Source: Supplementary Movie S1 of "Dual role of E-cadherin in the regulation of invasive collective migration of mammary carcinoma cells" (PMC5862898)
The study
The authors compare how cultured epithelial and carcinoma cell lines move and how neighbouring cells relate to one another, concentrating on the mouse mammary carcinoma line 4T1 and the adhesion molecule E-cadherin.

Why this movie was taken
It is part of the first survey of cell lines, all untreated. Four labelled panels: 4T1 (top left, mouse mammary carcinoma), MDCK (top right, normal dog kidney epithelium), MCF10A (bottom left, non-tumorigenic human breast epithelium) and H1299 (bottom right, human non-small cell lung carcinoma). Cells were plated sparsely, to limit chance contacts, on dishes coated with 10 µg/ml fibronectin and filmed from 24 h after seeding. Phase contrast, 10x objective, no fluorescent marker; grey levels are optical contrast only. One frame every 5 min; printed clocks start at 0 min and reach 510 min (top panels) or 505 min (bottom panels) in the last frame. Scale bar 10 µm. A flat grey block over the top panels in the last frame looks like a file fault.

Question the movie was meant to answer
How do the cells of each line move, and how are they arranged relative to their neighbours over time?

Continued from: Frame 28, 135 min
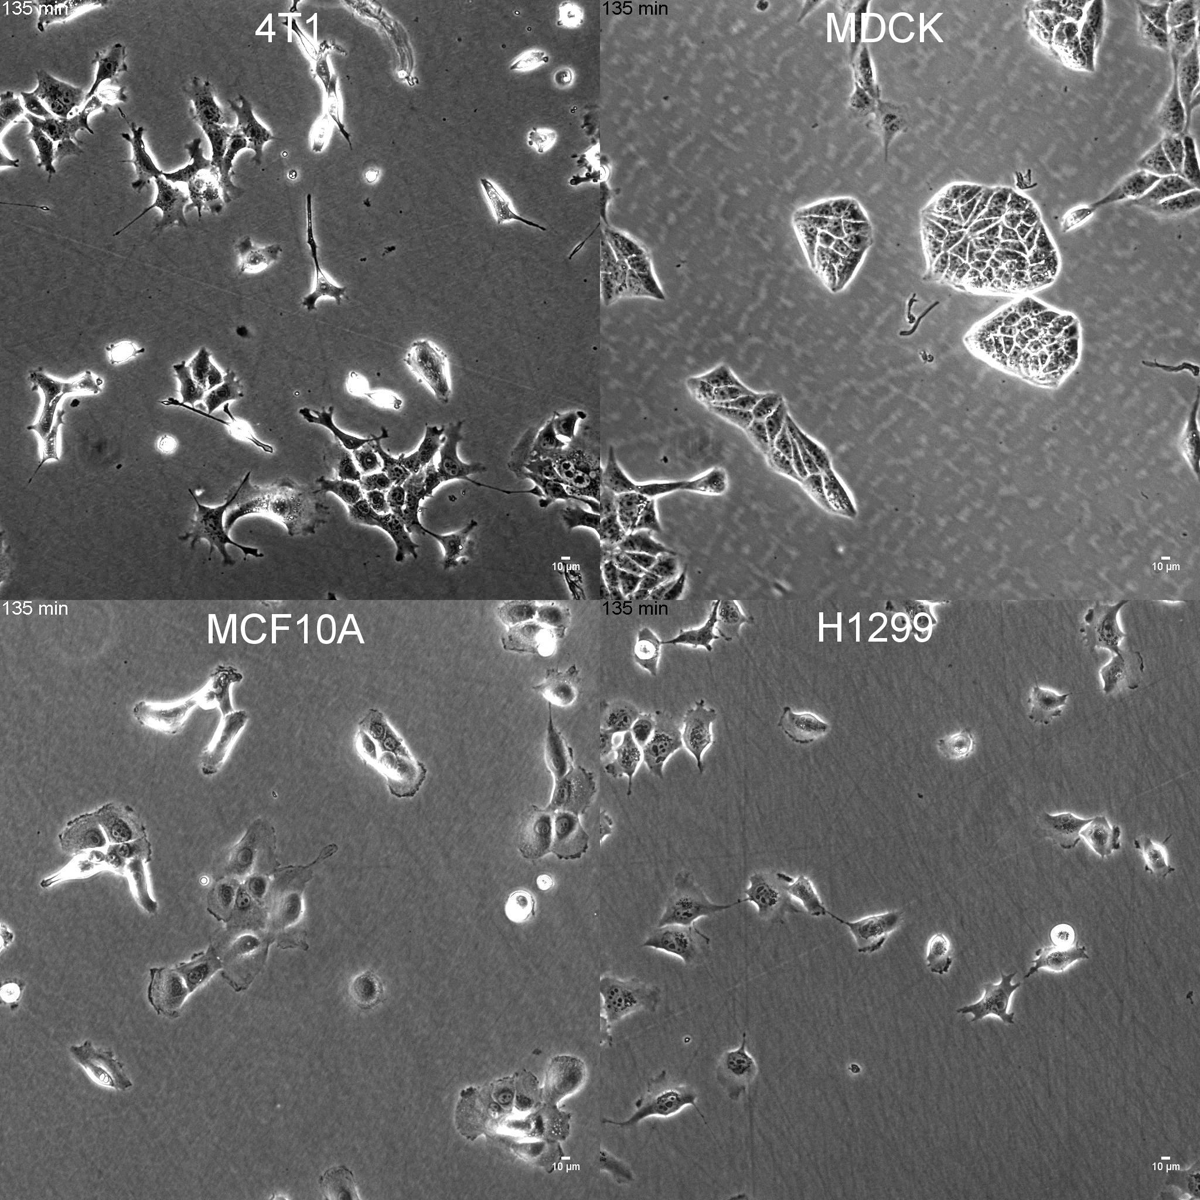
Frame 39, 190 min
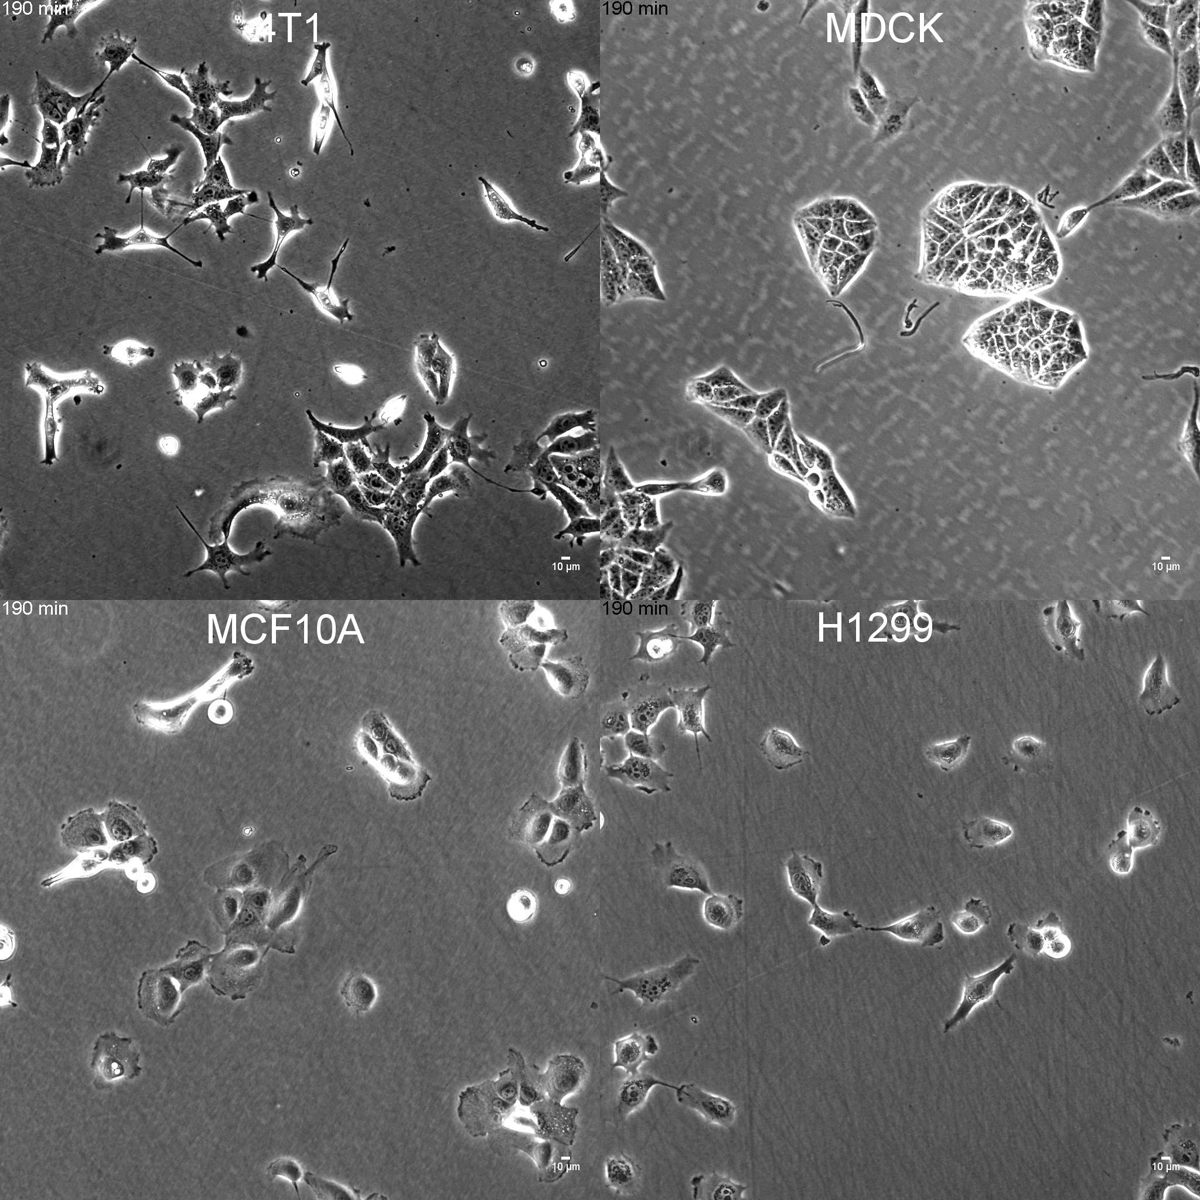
4T1 cells are now assembling chains by bridging gaps. The respread loner below the upper cluster elongates and by about 155 min links the cluster to the tailed spindle. That link gives way by 170, then reforms by 180 as a thin process, so reaching out can bring separated cells back into contact. The cluster's own arm does the reverse: a cell moves away but stays tethered by one straight, probably taut thread.

The cell that slid along the compact group reels in its tail, rounds by 155 and settles against the group, so its forward slide was not an escape. The touching rounded pair separates by 155, and one member joins the lower sheet, while an outlying cell is reabsorbed at the sheet's edge.

H1299's loose chain breaks and partly re-links, as expected of weaker, transient contacts; its rounded cell becomes two, probably by division. Two MCF10A arm cells round up, perhaps for mitosis, while the central group holds. MDCK islands stay put; small rounded cells appear within the elongated one, possibly dividing without breaking its cohesion.

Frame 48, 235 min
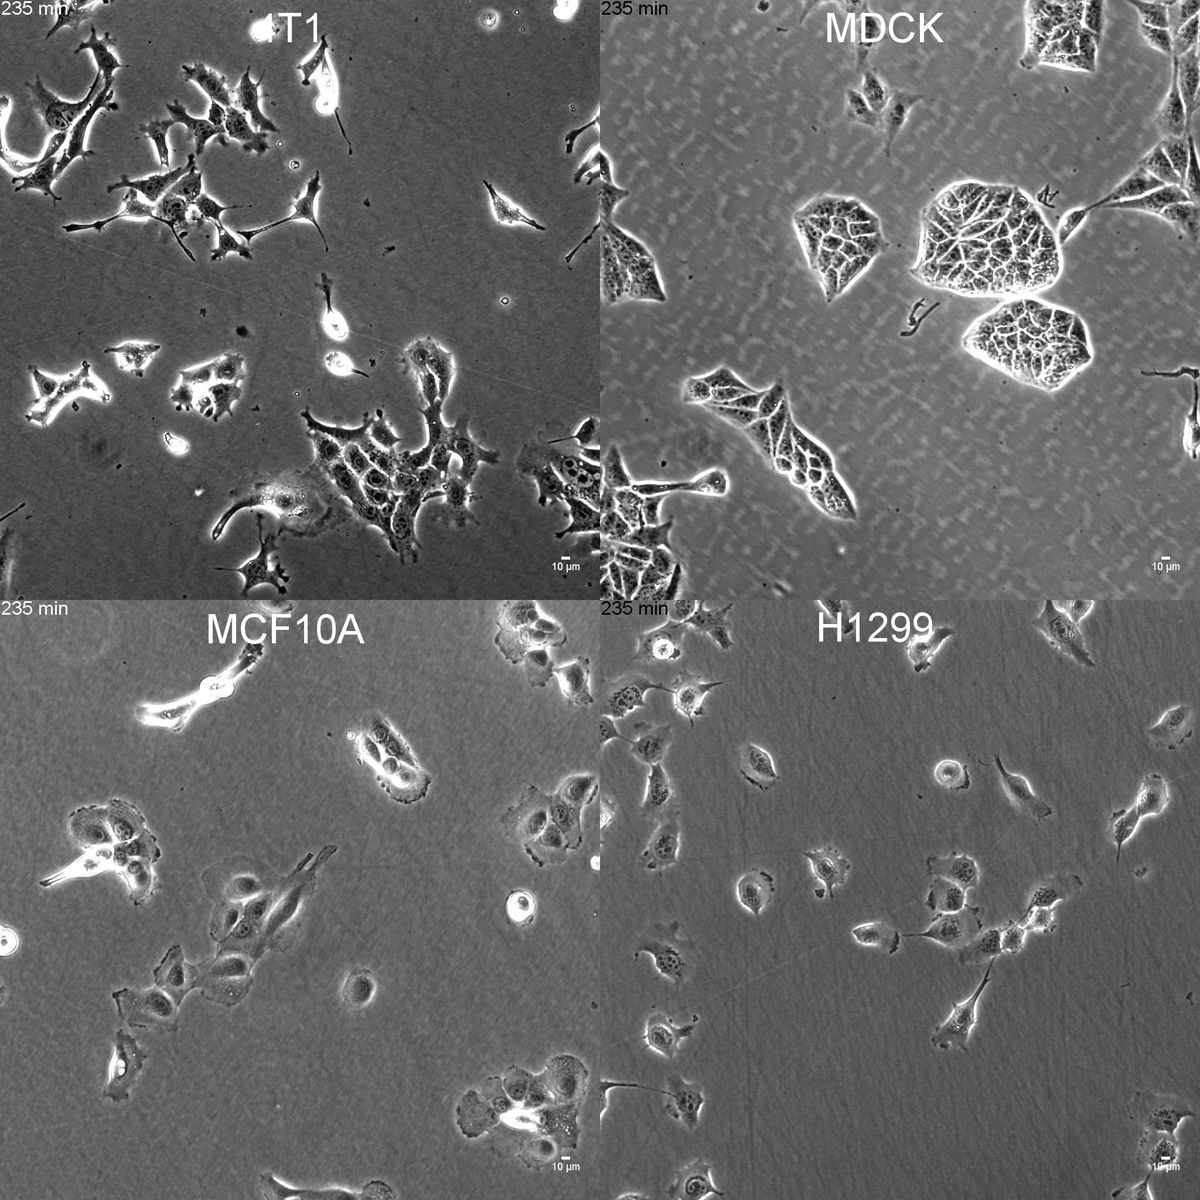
4T1 cells are now rearranging as much by breaking links as by making them. The tailed spindle again loses its chain partner by 200 min, shortens, rounds and then extends towards a loose rounded cell, reaching its side by 235, so detachment and partner-seeking can follow within half an hour. Its former partner instead turns back, and its thin process joins the upper cluster by about 220. The outlier held by one straight thread also ends up against that cluster, probably hauled in by its own traction or by tether contraction.

The lower sheet gains a small group: they link through a narrow arm by about 230, while the refractile cell on its edge flattens in. It also loses one: the thread that had held it to the neighbouring group since about 80 min is gone by 220, so a tether can last more than two hours before failing. The spiky cell parts from its curved neighbour.

H1299 cells again gather into a loose chain after earlier links broke. In MCF10A, rounded cells on the left group's edge spread within it, possibly as daughters, while a lone cell crawls up to the end of the central group's arm. In MDCK, large-island neighbours stay packed, and the tip cell of a nearby strand reaches the big island's edge.

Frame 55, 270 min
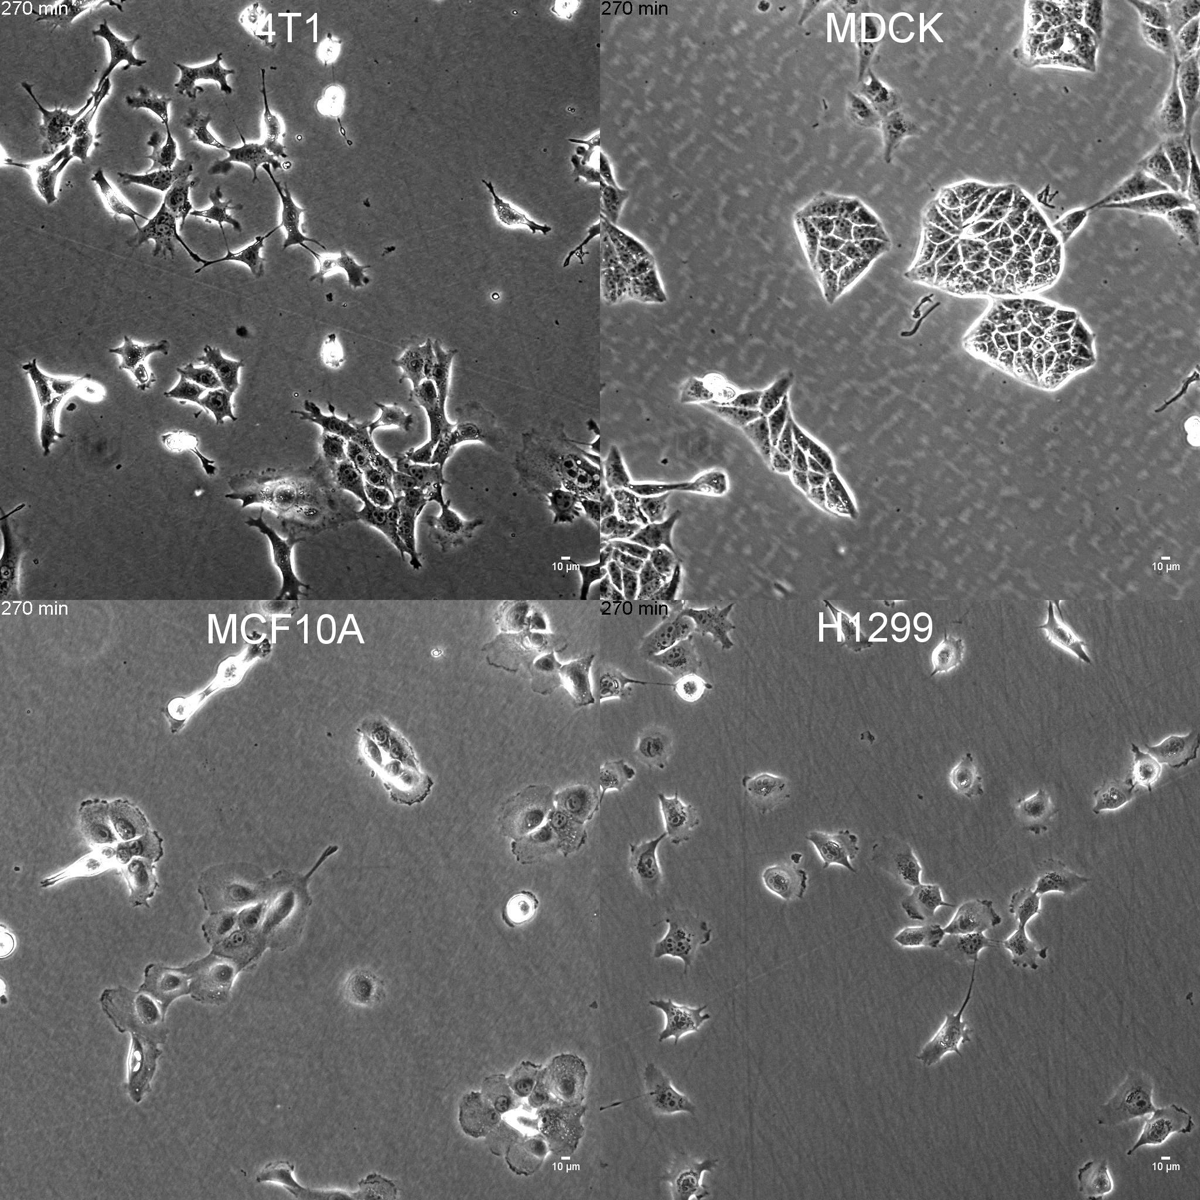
4T1 cells are now loosening one cluster while closing a gap elsewhere. The uppermost compact group opens into thinly connected and separate cells, and one makes contact through a long process with the outlying chain cell by about 260 min. The former spindle leaves its loose rounded partner by 245, travels toward that same chain cell, and has joined it by 260, its broad lamella now facing outward. It has thus rejoined an earlier neighbour, probably by protruding toward it and gripping on contact, though chance meeting cannot be excluded.

The refractile cell in the small group squeezes out from about 245, pulls free by 265, and ends beside the rounded loner. If it is the cell that had reeled in its tail, its settling was only temporary. The remaining members stay packed, so their junctions tolerated its exit.

H1299's loose chain splits and a distant pair gains a third cell. MCF10A's central group spreads into firmer contact with its lower cell. MDCK neighbours hold, even as one cell at an island's tip rounds up, probably for division.

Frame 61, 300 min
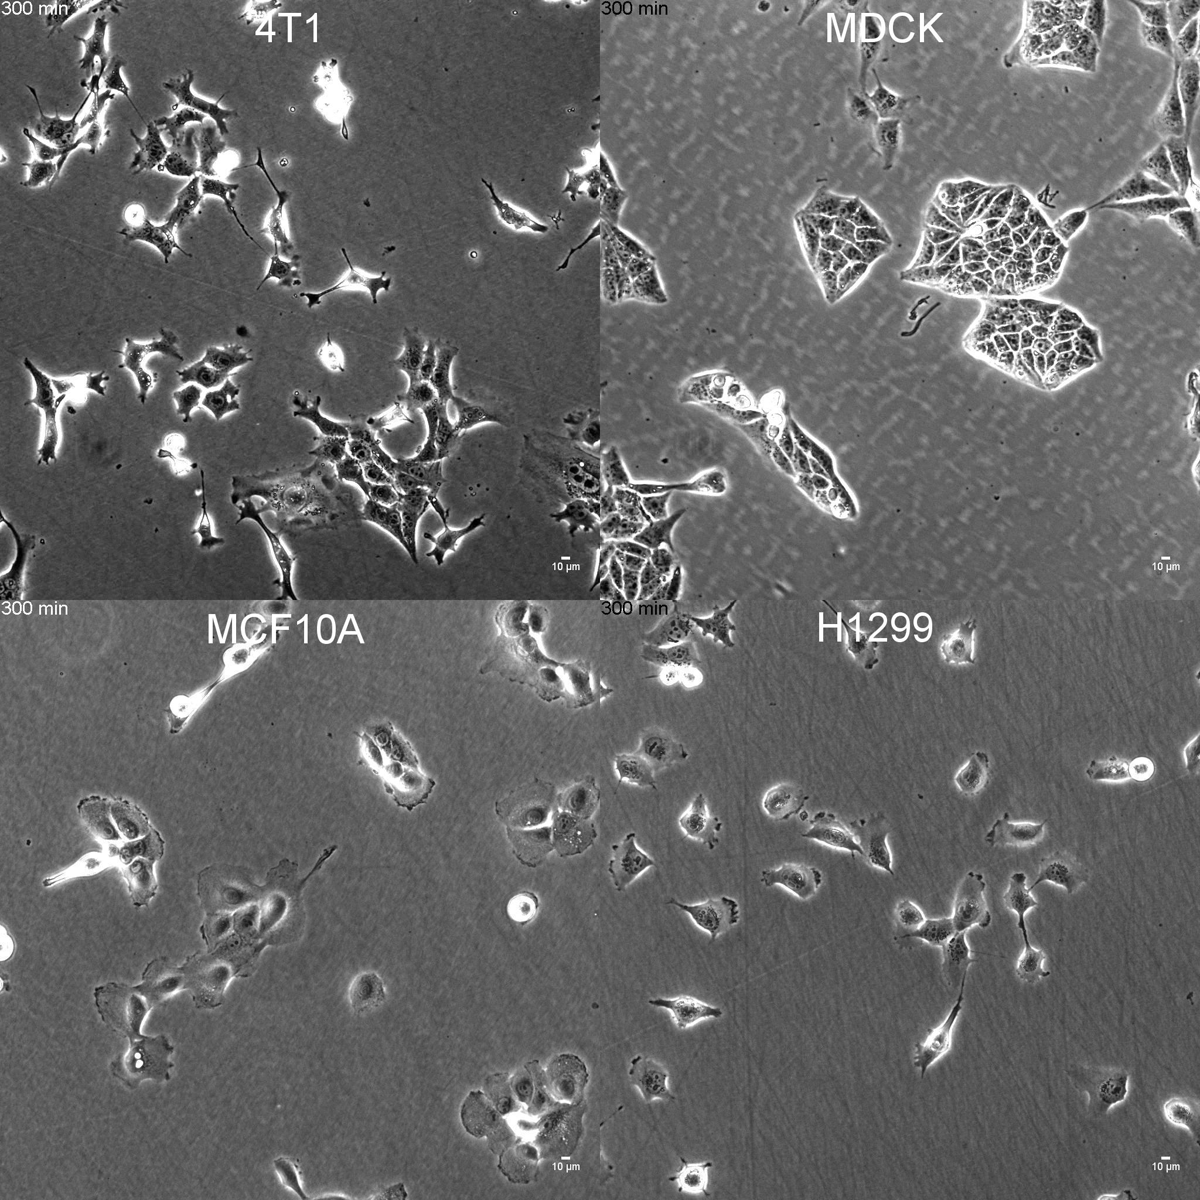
4T1 cells now gather into one group while its surrounding links break, so the net number of contacts says little about their turnover. Scattered cells beside the upper cluster pack together, but the thread joining it to the outlying chain is lost at about 280 min, opening the ring and leaving a separate line of cells. The former spindle had already left that chain by 275, so its rejoining was brief; it now extends a process back towards it. A cell on the cluster's edge rounds up on a taut thread by 285, then sits against its neighbour by 300, probably hauled in by tether contraction. The refractile escapee's pair parts, one body touches the broad cell beside the lower sheet, then several small bodies resolve; division or overlap could explain them.

In H1299, a rounded cell becomes two by 300, a pair stretches apart on a thread, and another pair separates. MDCK's rounded tip cell gives way to several close-packed cells, probably including daughters, within an intact island. MCF10A's end cell spreads while staying linked.

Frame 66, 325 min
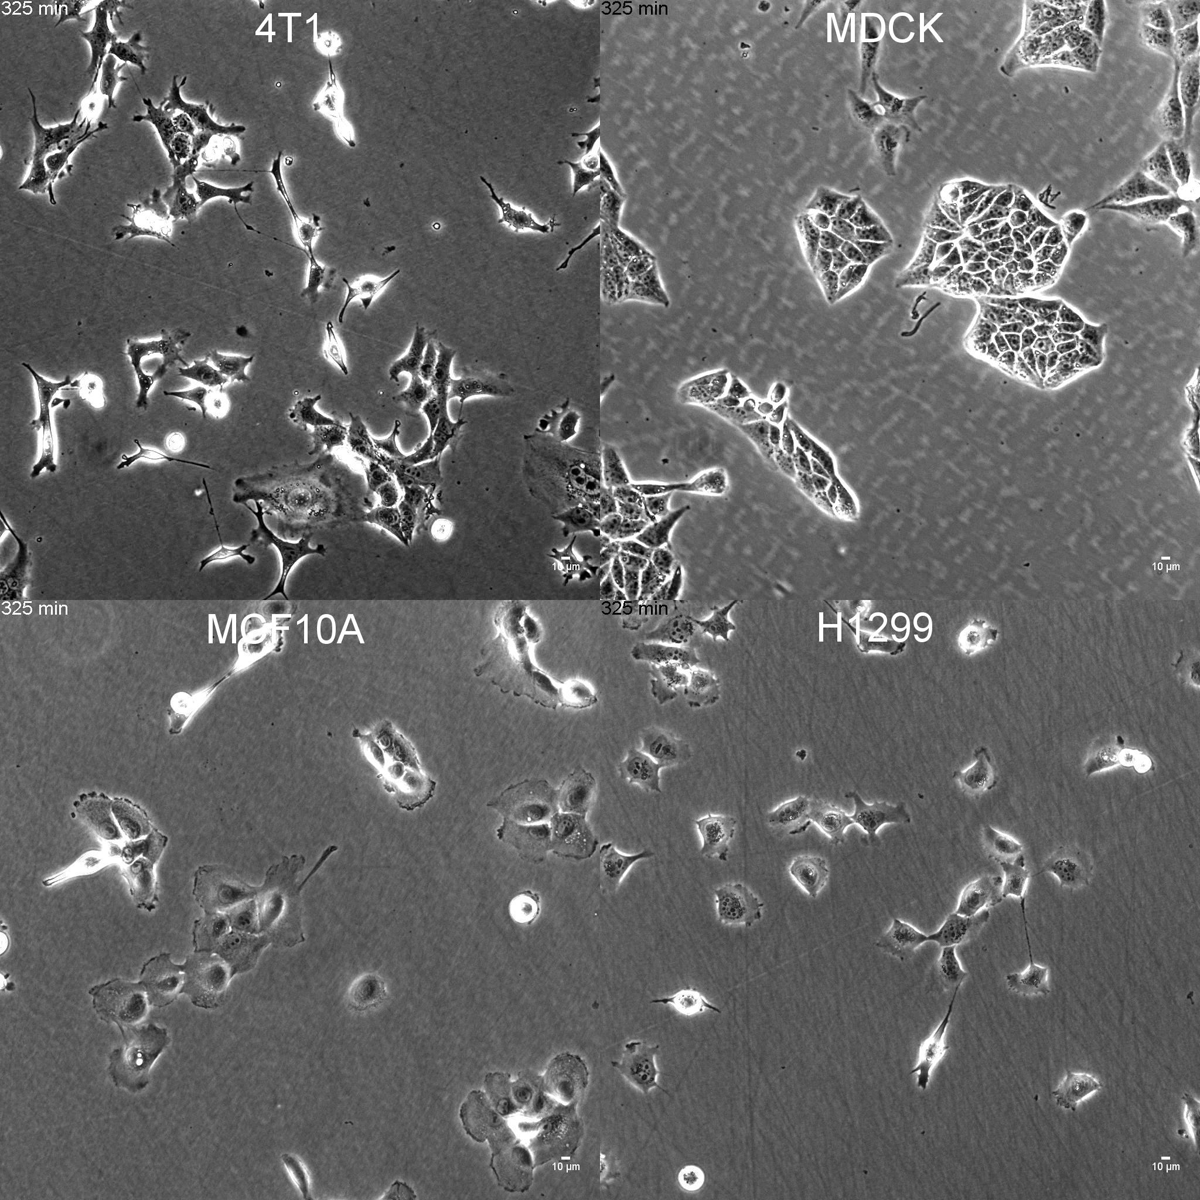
4T1 cells are using thin extensions to restore links even as other contacts loosen. By 315 min one straight, probably taut thread again joins the upper cluster to the outlying chain, which had lost its connection at about 280 min, so separation there was reversible. The former spindle redirects its process from that chain towards the lone cell below, almost reaching it by 325. Changing partner thus begins with a change in protrusion direction, though any external cue is only a guess.

In the lower sheet, the cell bridging the gap withdraws by about 310 and becomes a refractile body among its neighbours, reopening the gap. A spiky cell at the sheet's edge rounds within 10 min, and cells in the small group also round as it loosens; mitosis or weakened substrate grip could explain either.

H1299's rounded pair spreads apart as probable daughters, while other cells join a chain and one thread persists. MCF10A's end cell now hangs by a narrower link. MDCK islands hold, even as the bridging cell rounds against one.

